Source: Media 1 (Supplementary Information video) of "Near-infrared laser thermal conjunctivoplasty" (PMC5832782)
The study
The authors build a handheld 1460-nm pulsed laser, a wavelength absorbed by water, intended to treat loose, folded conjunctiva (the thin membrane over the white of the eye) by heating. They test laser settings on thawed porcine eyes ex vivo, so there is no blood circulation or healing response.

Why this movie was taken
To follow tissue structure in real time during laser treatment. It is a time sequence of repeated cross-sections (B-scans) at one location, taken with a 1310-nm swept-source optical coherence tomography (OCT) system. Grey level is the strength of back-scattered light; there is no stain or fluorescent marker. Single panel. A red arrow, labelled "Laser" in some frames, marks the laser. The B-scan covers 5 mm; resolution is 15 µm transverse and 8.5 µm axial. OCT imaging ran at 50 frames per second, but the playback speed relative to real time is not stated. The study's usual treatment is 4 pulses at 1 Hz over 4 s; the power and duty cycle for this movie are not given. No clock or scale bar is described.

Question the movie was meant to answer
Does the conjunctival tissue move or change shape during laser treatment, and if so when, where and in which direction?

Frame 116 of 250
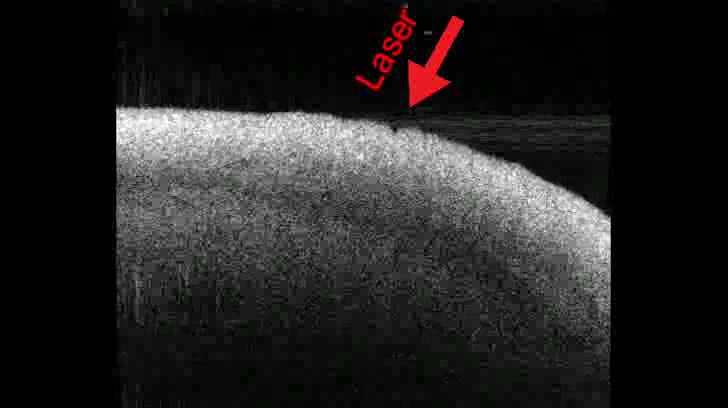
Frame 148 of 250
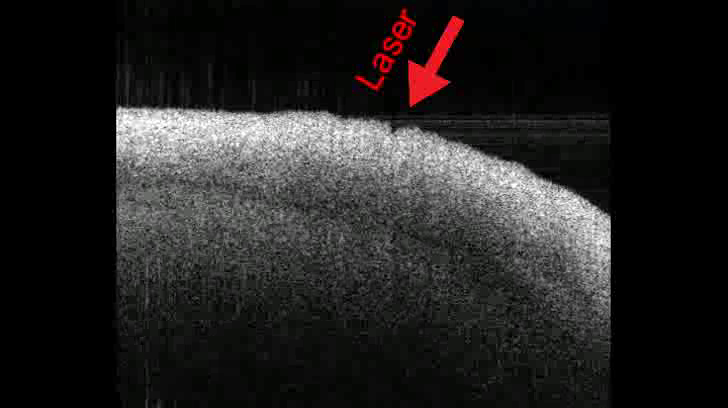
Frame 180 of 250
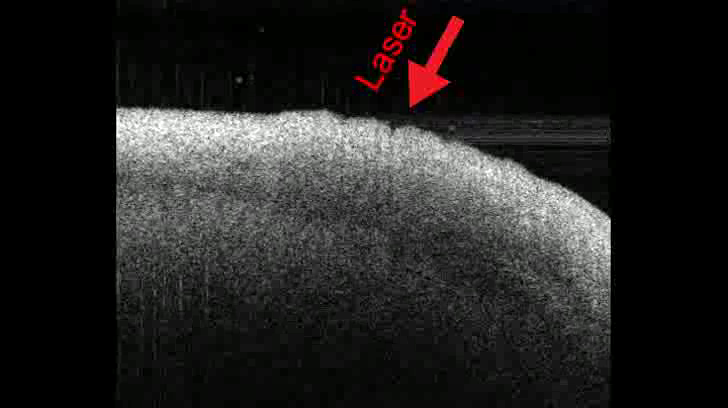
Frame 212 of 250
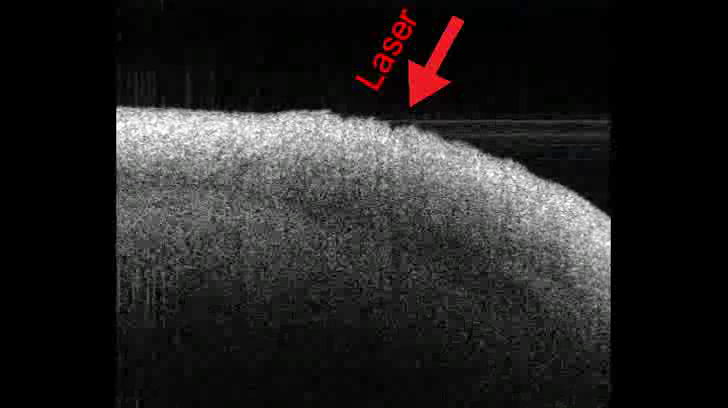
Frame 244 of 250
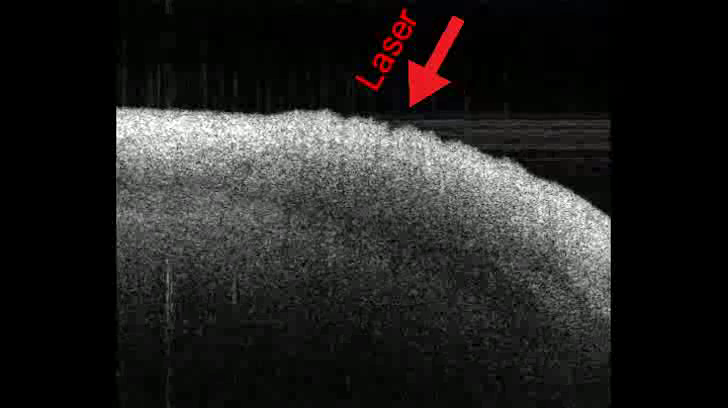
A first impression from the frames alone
Response changes from smooth lifting to wrinkling after the second contraction. Seen: the first two steps mainly raise tissue beside the crease and leave a fairly smooth surface. A swell appears with the second step, and the third and fourth add little height but sharpen the swell edge and produce dips and scallops roughly 0.2-0.5 mm apart, several at faint pre-existing dips. Inference: once shortening passes a threshold, the superficial layer can no longer thicken and buckles, as a stiffer skin on a shrinking base would. Surface drying is the main alternative. If buckling is right, there is an optimal pulse number beyond which the treatment makes new small folds, the opposite of its aim.

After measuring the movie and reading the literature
Eye membrane wrinkles as laser pulses shrink it
In one film of one thawed pig eye, four laser pulses shrank the surface membrane, which first mostly rose and then rose less while its surface kept getting rougher, gradually and with no clear threshold.

The tests that would decide the cause cannot be run on this movie: there is no wet-surface, epithelium-free, no-laser or varied-pulse control. Everything here rests on one thawed eye, one scan line and four pulses.

What is seen is a gradual change in how the membrane responds. Each of four bursts, 50 frames apart, draws tissue toward the crease, shortening the heated zone by 4, 9, 12 and 15% in total. Measured against the unheated side, the surface rises 3.4 and 2.35 px in the first two pulses, then 0.8 and 0.4 px. Lift per unit shortening falls about fourfold. Meanwhile the surface roughens at four of four pulses, under all seven ways of removing the background curve. Four of five new dips deepen at every pulse at the same tissue site; one barely changes, and the old crease does not deepen steadily.

Two parts of the reader's account fail. Roughening is detectable after pulse 1 and follows a smooth curve better than a hinge, so no threshold after the second contraction is supported, although pulse 2 often gives the largest step. And the ripples have no reliable spacing: gaps run from 24 to 59 px, and an apparent 49-px period came mainly from the old crease (p=0.12). Faint earlier dips predict the final pattern only weakly (r=0.37).

Ordinary drying is unlikely, because nothing roughens before the laser or on the unheated side, and 94% of the gain falls in pulse windows. Water driven off by the laser remains a serious rival: specks, probably droplets, appear around every pulse, and heat accumulates from pulse to pulse. Patchy collagen shrinkage also fits the irregular spacing. Buckling of a stiff skin is now a minority view: contraction looked uniform over the depths tracked, though the top 0.13 mm was unresolved.

The paper reports inward shrinkage only. Its Fig. 2b 'After' matches frame 79, after one pulse of four, and so looks smoother than the movie's end. Photographs in Figs 3, 4 and 6 show uncommented surface texture. A mouse study with similar pulses describes no ripples in the passages read.

Wrinkling of compressed soft layers is known. What is left as new is a pulse-by-pulse record that lift fades while shortening and roughening go on. An optimal pulse number is a suggestion only.

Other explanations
1. Air drying without laser: about 3%. No roughening before laser or at the unheated left; 94% of the gain in pulse windows.
2. Laser-driven water loss or surface heat damage: about 40%, alone or combined. For: bright airborne specks appear during or after 4 of 4 pulses, likely steam droplets (inference; the counter also gives a few false hits before laser); temperatures climb pulse by pulse in Fig. 1; authors call the 30% duty-cycle surface damaged. Power and duty cycle here are not given. Not separable from contraction in this movie.
3. Uneven collagen shrinkage: about 25%. Irregular spacing and fixed sites fit this at least as well as buckling.
4. Buckling of a stiff skin: 15-20%. Against: no threshold, no robust period, uniform contraction over 12-36 px depth (4.2/3.6/4.7/4.3% in pulse 1). Not excluded: top 0.13 mm unresolved.
5. Passive steepening of old bumps: only a part; pre-laser pattern r=0.37.
6. Tissue sliding through the scan plane: possible in part; a bright spike at x=204 vanishes after pulse 1.
7. Compression or overlay artefact: unlikely; left control flat and two edge detectors agree in direction.
Rivals overlap.

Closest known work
Nearest opened: PMC5832782, the source, same movie: inward shrinkage reported, roughening not. 
PMC10053331 (passages read): four 0.2-s 3-W pulses of the same laser type in mice; shrinkage like cautery, epithelium kept but thinned at day 3. No ripples or pulse-by-pulse imaging in the passages read.
PMC5499807 (passages read): real-time OCT of pig oesophagus during radiofrequency heating; pressed by a catheter, measures coagulum thickness.
PMC5799209, PMC5741764, PMC6403687 (openings only): creasing and wrinkling of compressed soft layers.
PMC11767193 (opening only): heat-shrunk skin flaps.
Left as new: the pulse-by-pulse measurement that lift fades while shortening and roughening continue, in one eye. Eight searches found no such report; closed-access papers were out of reach.

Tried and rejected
Rejected: a threshold after pulse 2 (best hinge at 2% contraction, worse than a smooth curve). Rejected: my earlier claim of a 0.5-mm period set at pulse 1; it came largely from the old crease and fails masking and a random-profile test (p=0.12).
Measurements against the reading: band power at 30-80 px falls at pulse 3 (9.1 to 8.2); polynomial-detrended first step only 0.09 px; 1 of 5 dips barely grows; crease not steadily deeper; left-swell region gains almost nothing at pulse 4 (1.05 to 1.10); surface level falls transiently in pulses 3-4, also at the left, so lift needed a reference correction. 
Unreliable: tracking deeper than about 50 px. Replaced: a simple threshold edge detector with staircase errors.

